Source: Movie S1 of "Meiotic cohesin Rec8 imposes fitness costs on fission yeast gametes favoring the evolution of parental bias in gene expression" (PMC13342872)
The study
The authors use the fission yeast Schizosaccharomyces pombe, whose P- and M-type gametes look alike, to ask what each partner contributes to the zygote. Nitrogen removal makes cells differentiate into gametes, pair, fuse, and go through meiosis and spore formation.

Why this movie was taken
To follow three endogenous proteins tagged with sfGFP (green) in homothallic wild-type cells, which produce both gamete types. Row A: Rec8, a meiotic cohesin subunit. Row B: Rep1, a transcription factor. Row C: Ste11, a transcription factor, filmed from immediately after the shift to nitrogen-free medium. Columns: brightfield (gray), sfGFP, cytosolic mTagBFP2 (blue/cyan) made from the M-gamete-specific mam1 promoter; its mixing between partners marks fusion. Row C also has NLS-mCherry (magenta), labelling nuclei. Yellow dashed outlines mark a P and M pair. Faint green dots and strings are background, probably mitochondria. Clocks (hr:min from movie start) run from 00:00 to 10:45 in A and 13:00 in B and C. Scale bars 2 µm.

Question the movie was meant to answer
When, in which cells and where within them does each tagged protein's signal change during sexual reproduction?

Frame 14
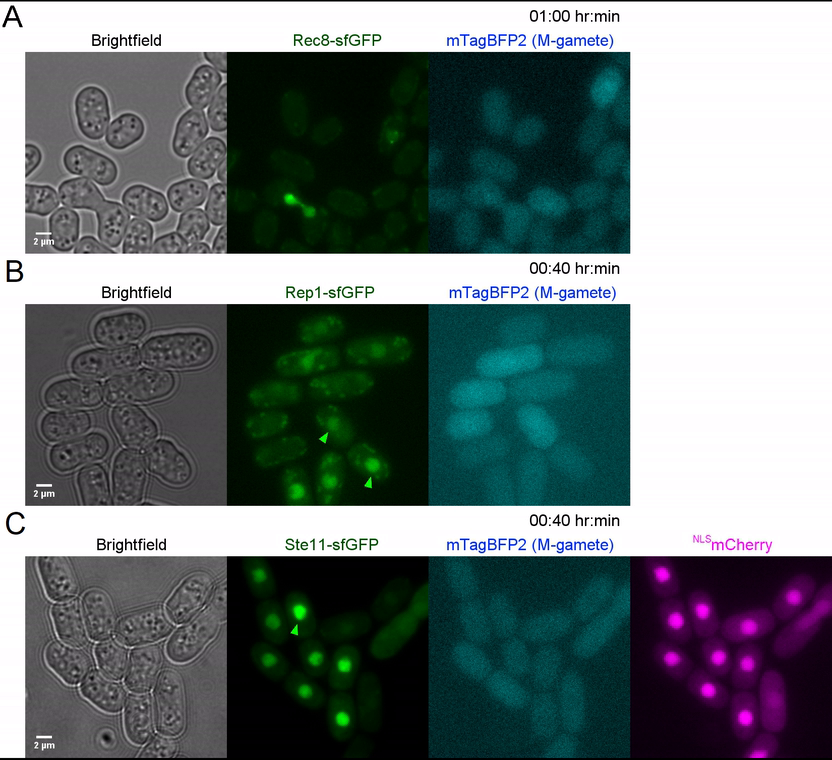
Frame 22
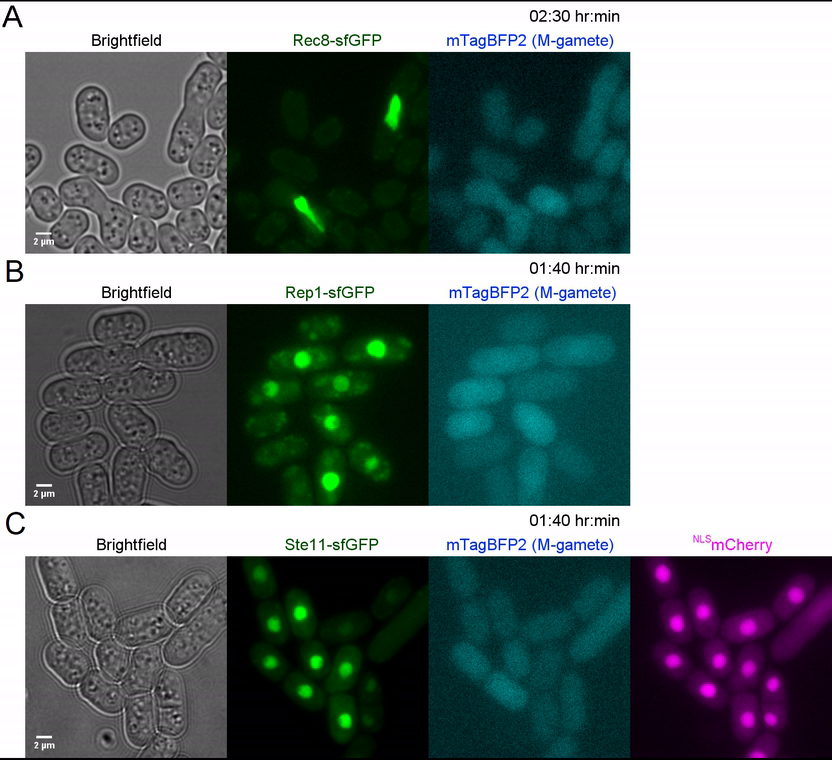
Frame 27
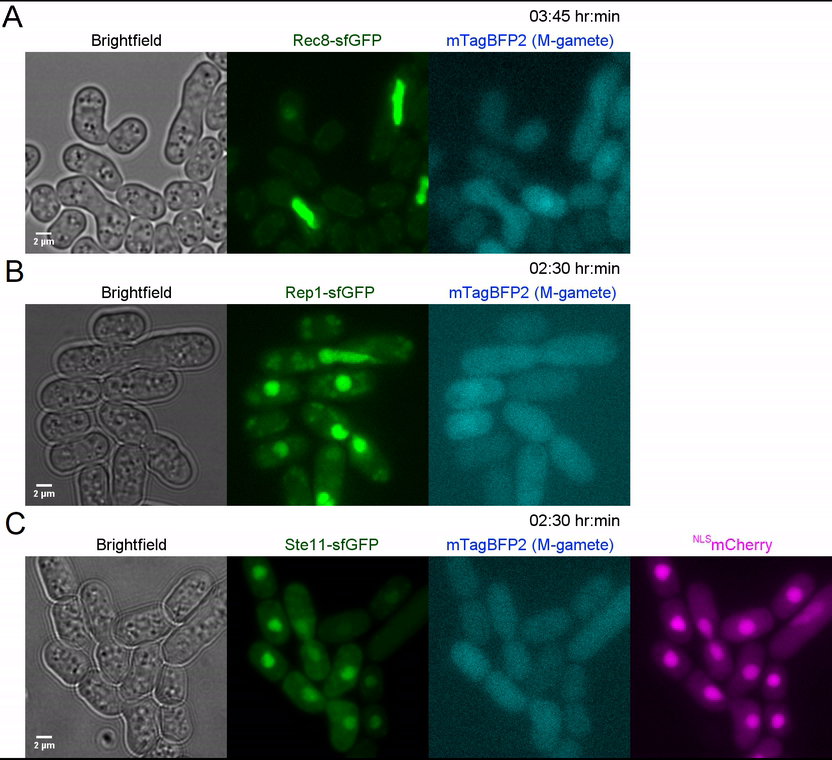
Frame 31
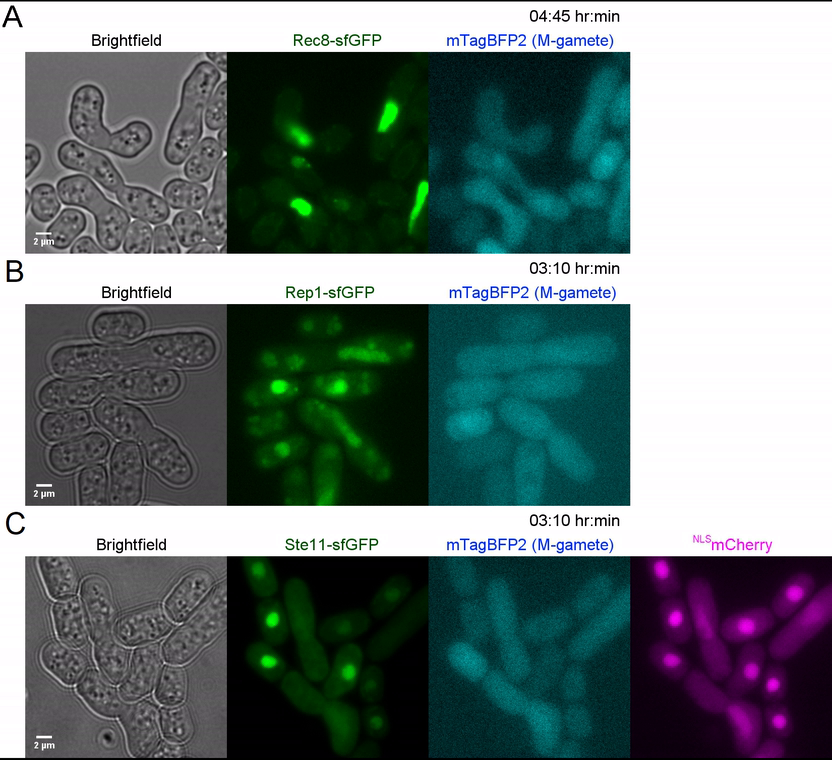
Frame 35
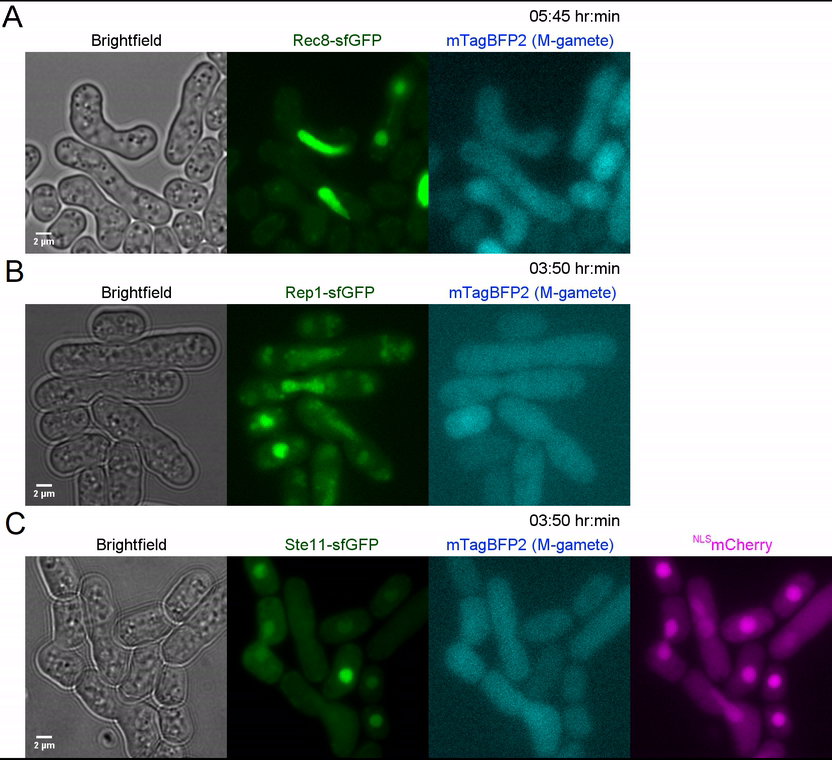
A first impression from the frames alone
Fusion removes Ste11 from zygotic nuclei within tens of minutes while NLS-mCherry still marks them. Seen: nuclear Ste11 is lost and becomes diffuse around mixing and nuclear convergence, whereas the NLS cargo remains enriched. Rep1 and Rec8 stay nuclear at the same stage in their rows. Inference: a fusion-triggered, selective export or import block, perhaps followed by degradation, ends mating transcription and helps prevent re-mating. Dilution into a doubled cytoplasm cannot by itself abolish nuclear enrichment. NLS-mCherry also weakens somewhat, so part of the change may be shared.

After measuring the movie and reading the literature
Fused yeast gametes quickly clear Ste11 from nuclei
In all seven fused yeast pairs timed, the mating regulator Ste11 left the nuclei within about 20 to 30 minutes, before most of it was lost and ahead of a general nuclear marker, which then also faded; some unfused cells showed a similar, reversible exit.

Ste11 drives the mating programme, so a zygote should need to silence it. The first reader saw Ste11 leave zygotic nuclei while NLS-mCherry stayed, and inferred a selective export or import block. No perturbation or fusion-defective control exists in these movies, so cause and mechanism stay untested.

The Ste11 loss is real. In four wild-type pairs timed by BFP mixing, Ste11 N/C falls from 5.0-5.9 to 1.6-1.8 in 30 min, against 1.3-1.5 for cytosolic BFP on the same masks. Three of three zygotes in the pheromone mutant of Movie S2 do the same.

Two parts of the interpretation gain support. Exit runs ahead of protein loss: when at most 12% of nuclear excess remains, 76-85% of total signal is left, and cytoplasmic signal rises 15-32%, in seven of seven zygotes. Degradation nevertheless begins during exit. And Ste11 leads NLS-mCherry in seven of seven, whatever the mask size. Rep1 N/C did not fall early in two of two assessable pairs.

Two parts need correction. NLS-mCherry does not simply persist: it retains only 35-44% of its excess at 30 min in wild type and 12-30% later in Movie S2. A general weakening of nuclear retention, perhaps mostly of small proteins, or a change of nuclear shape, accompanies the Ste11 change; it starts while two nuclei are still visible. And fusion is not strictly required. Two of six unfused cells lost nuclear Ste11 together near f70 and regained it by f75, with mCherry unchanged and BFP unmixed. A third dipped as neighbours fused, recovered, and later lost enrichment for good without fusing. The other three did not. A shared disturbance of the medium or imaging cannot be excluded. Ste11 shuttling under pheromone and nutrient control is known, so loss of pheromone input is a plausible trigger, as are CDK or a zygotic signal. A role in preventing re-mating is not tested.

The Movie S1 legend already says that Ste11 level and nuclear targeting 'rapidly decrease upon gamete fusion as Ste11 is degraded in zygotes'. SI Figs. S2N and S3C plot N/C only to about fusion, where it begins to dip. In what I read, the order of exit and loss, the marker comparison and the reversible dips are not reported. The core finding is therefore in the source paper; what is added is a modest kinetic lead from few cells in a display movie.

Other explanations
1. Degradation plus stopped synthesis alone (the legend's emphasis), 0.2. For: total starts to fall at once; nuclear destruction with cytoplasmic synthesis is not excluded. Against: cytoplasmic rise, 7 of 7; only 15-24% total lost when at least 88% of nuclear excess is gone.
2. General loss of nuclear retention, 0.15 as main cause. For: NLS-mCherry falls too, 7 of 7. Against: Ste11 leads, 7 of 7; Rep1 does not fall early, 2 of 2; 3sfGFP-NLS is bright in the nucleus at 30 min in SI Fig. S2J; reversible Ste11 dips without mCherry change.
3. Optics or nuclear shape, 0.04. Against: BFP flat on the same masks; Ste11 fall starts while two round nuclei persist. Could explain part of the mCherry fall.
4. Dilution, 0.01. Both partners carry Ste11.
Pheromone shut-off is a possible trigger within the best explanation, not separable here from a zygote-specific signal.

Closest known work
Nearest: PMC13342872 (source; opened): same data, same fall of Ste11 level and nuclear targeting on fusion, explained as degradation. Left as new: timing of exit against total loss, comparison with NLS-mCherry and Rep1, reversible dips.
PMC7815208 (opened, passages): zygotic Mei3/Mei2 mating blocks, S-phase 35±7 min after fusion, CDK inhibits Ste11; no zygotic Ste11 localisation in passages read. Its cited 2018 Nature paper (Pi-Mi) was not available.
PMC2901329 (opened, localisation section and discussion): Ste11 shuttles; starvation and pheromone drive nuclear accumulation, PKA and TOR oppose it; no zygote time course there. Cites Qin 2003, not opened.
PMC5760542 (opened, passages): Pat1 phosphorylation with Rad24 inhibits Ste11 nuclear localisation.
PMC8061692, PMC11750111: search hits only, not opened.

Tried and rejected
Bleaching or focus drift (central unfused cell steady 02:00-04:40); thickness (BFP on same masks); saturation (understates the fall); mask size (5-20%, same order); repeated early frames (affects edge pair only); S2 chromatic offset of about 6 px, corrected. Unresolved: a brief Ste11 dip about f17-18 in marked, lower and top-left cells with mCherry unchanged, either another reversible exit or an imaging/medium disturbance; the same disturbance could underlie the paired f70 dip. Third Rep1 pair discarded because BFP mixing was ambiguous in its region. Searches found no published zygotic Ste11 localisation series, open abstracts only.

